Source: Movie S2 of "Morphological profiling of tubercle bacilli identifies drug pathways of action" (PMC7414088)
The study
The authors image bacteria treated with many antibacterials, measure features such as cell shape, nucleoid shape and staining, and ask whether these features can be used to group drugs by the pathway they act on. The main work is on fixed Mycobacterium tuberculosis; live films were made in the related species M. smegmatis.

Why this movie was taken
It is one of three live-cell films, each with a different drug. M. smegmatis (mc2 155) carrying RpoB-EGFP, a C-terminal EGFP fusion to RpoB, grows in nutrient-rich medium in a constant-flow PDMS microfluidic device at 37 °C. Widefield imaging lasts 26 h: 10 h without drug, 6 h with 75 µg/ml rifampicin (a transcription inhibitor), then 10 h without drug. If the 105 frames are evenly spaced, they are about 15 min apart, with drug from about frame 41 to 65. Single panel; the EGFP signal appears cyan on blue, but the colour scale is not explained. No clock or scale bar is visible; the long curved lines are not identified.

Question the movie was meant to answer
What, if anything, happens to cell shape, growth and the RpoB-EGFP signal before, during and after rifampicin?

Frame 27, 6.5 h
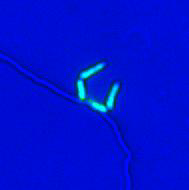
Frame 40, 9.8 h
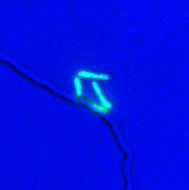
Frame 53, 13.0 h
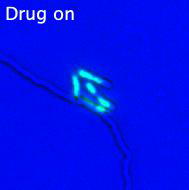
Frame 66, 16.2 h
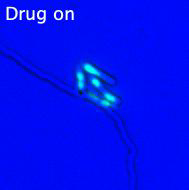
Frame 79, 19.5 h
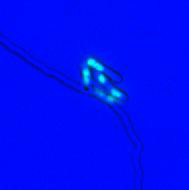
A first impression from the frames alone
RpoB-EGFP empties from the old-pole end only, through a thin retracting tail. Seen: from about 11 to 17 h RpoB withdraws toward the hinge (the newest pole) while the rod outline hardly changes. A narrow, dimmer tail points at the outer pole and shortens last, leaving roughly half the rod without signal. Established: most polymerase is DNA-bound, and mycobacterial chromosomes are tethered through ParB/origin and polar Wag31 systems. Inference: contraction toward a fixed point suggests that the chromosome is held near the newest pole, or that the tail is the last extended chromosome arm being reeled in. Uniform compaction about a free centre would empty both ends. Only one cell shows it clearly.

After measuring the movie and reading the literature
Rifampicin empties one cell from one end
In one of four rifampicin-treated mycobacteria the polymerase signal, which normally marks the chromosome, shrank from the older end only; that cell's signal already sat nearer the other end before the drug, so ordinary shrinkage may explain it, but no DNA was imaged and the cells are too few to say whether direction matters.

What cannot be settled comes first: there is no DNA stain, no pole or chromosome marker and no second rifampicin film, so neither the cause nor a rule about cell ends can be tested here.

What is seen is real. In one of four cells, the upper outer one, the RpoB-EGFP signal retreats from the outer, older pole. Its outer edge moves from 31.5 to 18.5 px over frames 43-70 (slope -0.47 px per frame over frames 44-70, r=-0.985, same trend at four thresholds), while the hinge edge moves about 2 px. A tail thins from 5.5 to 0.5 px. The outline of the tip does not shrink. About two thirds of the retreat precedes the clear fall in focus. The emptied half keeps a dim signal.

The other cells do not give one rule. The lower outer cell, with the same pole history, parts into two lobes and stays centred. The upper inner cell drifts weakly away from its older pole, centroid 0.49 to 0.41, though its end is hard to place. The fourth cannot be scored.

My preferred account, about 65%, is ordinary compaction of an off-centre nucleoid. Before drug, the signal in the first cell already lay nearer the hinge, with centroid 0.37-0.44 and no hinge gap, and M. smegmatis nucleoids are reported to sit closer to the new pole. An off-centre body touching one end empties the other end when it shrinks; the first reader's argument assumed a centred one. A lone ParB focus is usually near midcell, which does not favour a polar anchor. One lobe or two is also what nalidixic acid produces, depending on replication.

Some measurements go against this. The asymmetry was weakening as drug arrived, and the signal then nearly filled the rod. The upper inner cell was centred beforehand, yet drifted the same way. A tether therefore stays possible, about 12%. Loss or release of polymerase from the outer half also stays possible, about 20%, because saturation hides whether the hinge lobe gains what the tail loses.

Other drugs offer little: one ethambutol cell shows a late, partial version, and moxifloxacin makes the signal diffuse.

The source paper's four figures do not show this experiment, and its caption gives only dose and timing. The nearest known result is contraction of tagged RpoB in 4 of 8 rifampicin-treated cells (PMC6181997). What is left as new is a one-sided course with a thinning tail, in one cell.

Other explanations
(a) Chromosome held near the newest pole, or a last arm reeled in: about 12%. For: hinge edge nearly fixed; A weakly the same way, 2 of 3 scorable cells in all. Against: D, same pole history, does not do so; a lone ParB focus is usually near midcell (PMC6007833). Untested. (b) Polymerase leaves the DNA or is lost in the outer half while DNA stays: about 20%. For: no DNA stain; residual dim signal; any gain by the hinge half is hidden by saturation. Against: sharp edges and lobes, whereas released polymerase would be expected to spread, as the signal does under moxifloxacin. Untested. (c) Optical artefact: about 3%. Against: four thresholds agree, outline of the emptied end is visible. Some focus loss does overlap the last third of the retreat.

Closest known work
Nearest: PMC6181997 (opened at passages): M. smegmatis RpoB-mApple in rifampicin time-lapse; 4 of 8 cells dimmed 'with apparent nucleoid contraction'. Same species, drug, kind of label and outcome. Left as new: the one-sided course and thinning tail in one cell; the passages read give no direction by pole age, and its supplementary movie was not seen. PMC6761567 (opened): HupB-EGFP, nucleoid closer to new pole; nalidixic acid compacts it to about 27% of initial size, one or two clusters. Different drug and marker. PMC6135046 (opened): rifampicin raises condensed DNA in M. tuberculosis; polar relocation in starved M. smegmatis. PMC10028186 (opened): chromosome closer to new pole. PMC6007833 (opened): ParB usually near midcell. PMC4488752 (opened): E. coli contraction in minutes, then axial expansion. PMC5915789 not available.

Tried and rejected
Duplicate frames: none. Threshold choice: trend unchanged. Cell shortening: tip does not retract. Focus change: cannot explain the first two thirds. Signal conservation between tail and hinge lobe: untestable, saturated. Automatic tip detection fails after frame 76 and was not used. D's far gap in a check is contaminated by a neighbour and not used. Claim in my first draft that no other cell showed any one-sidedness: withdrawn, A does weakly.

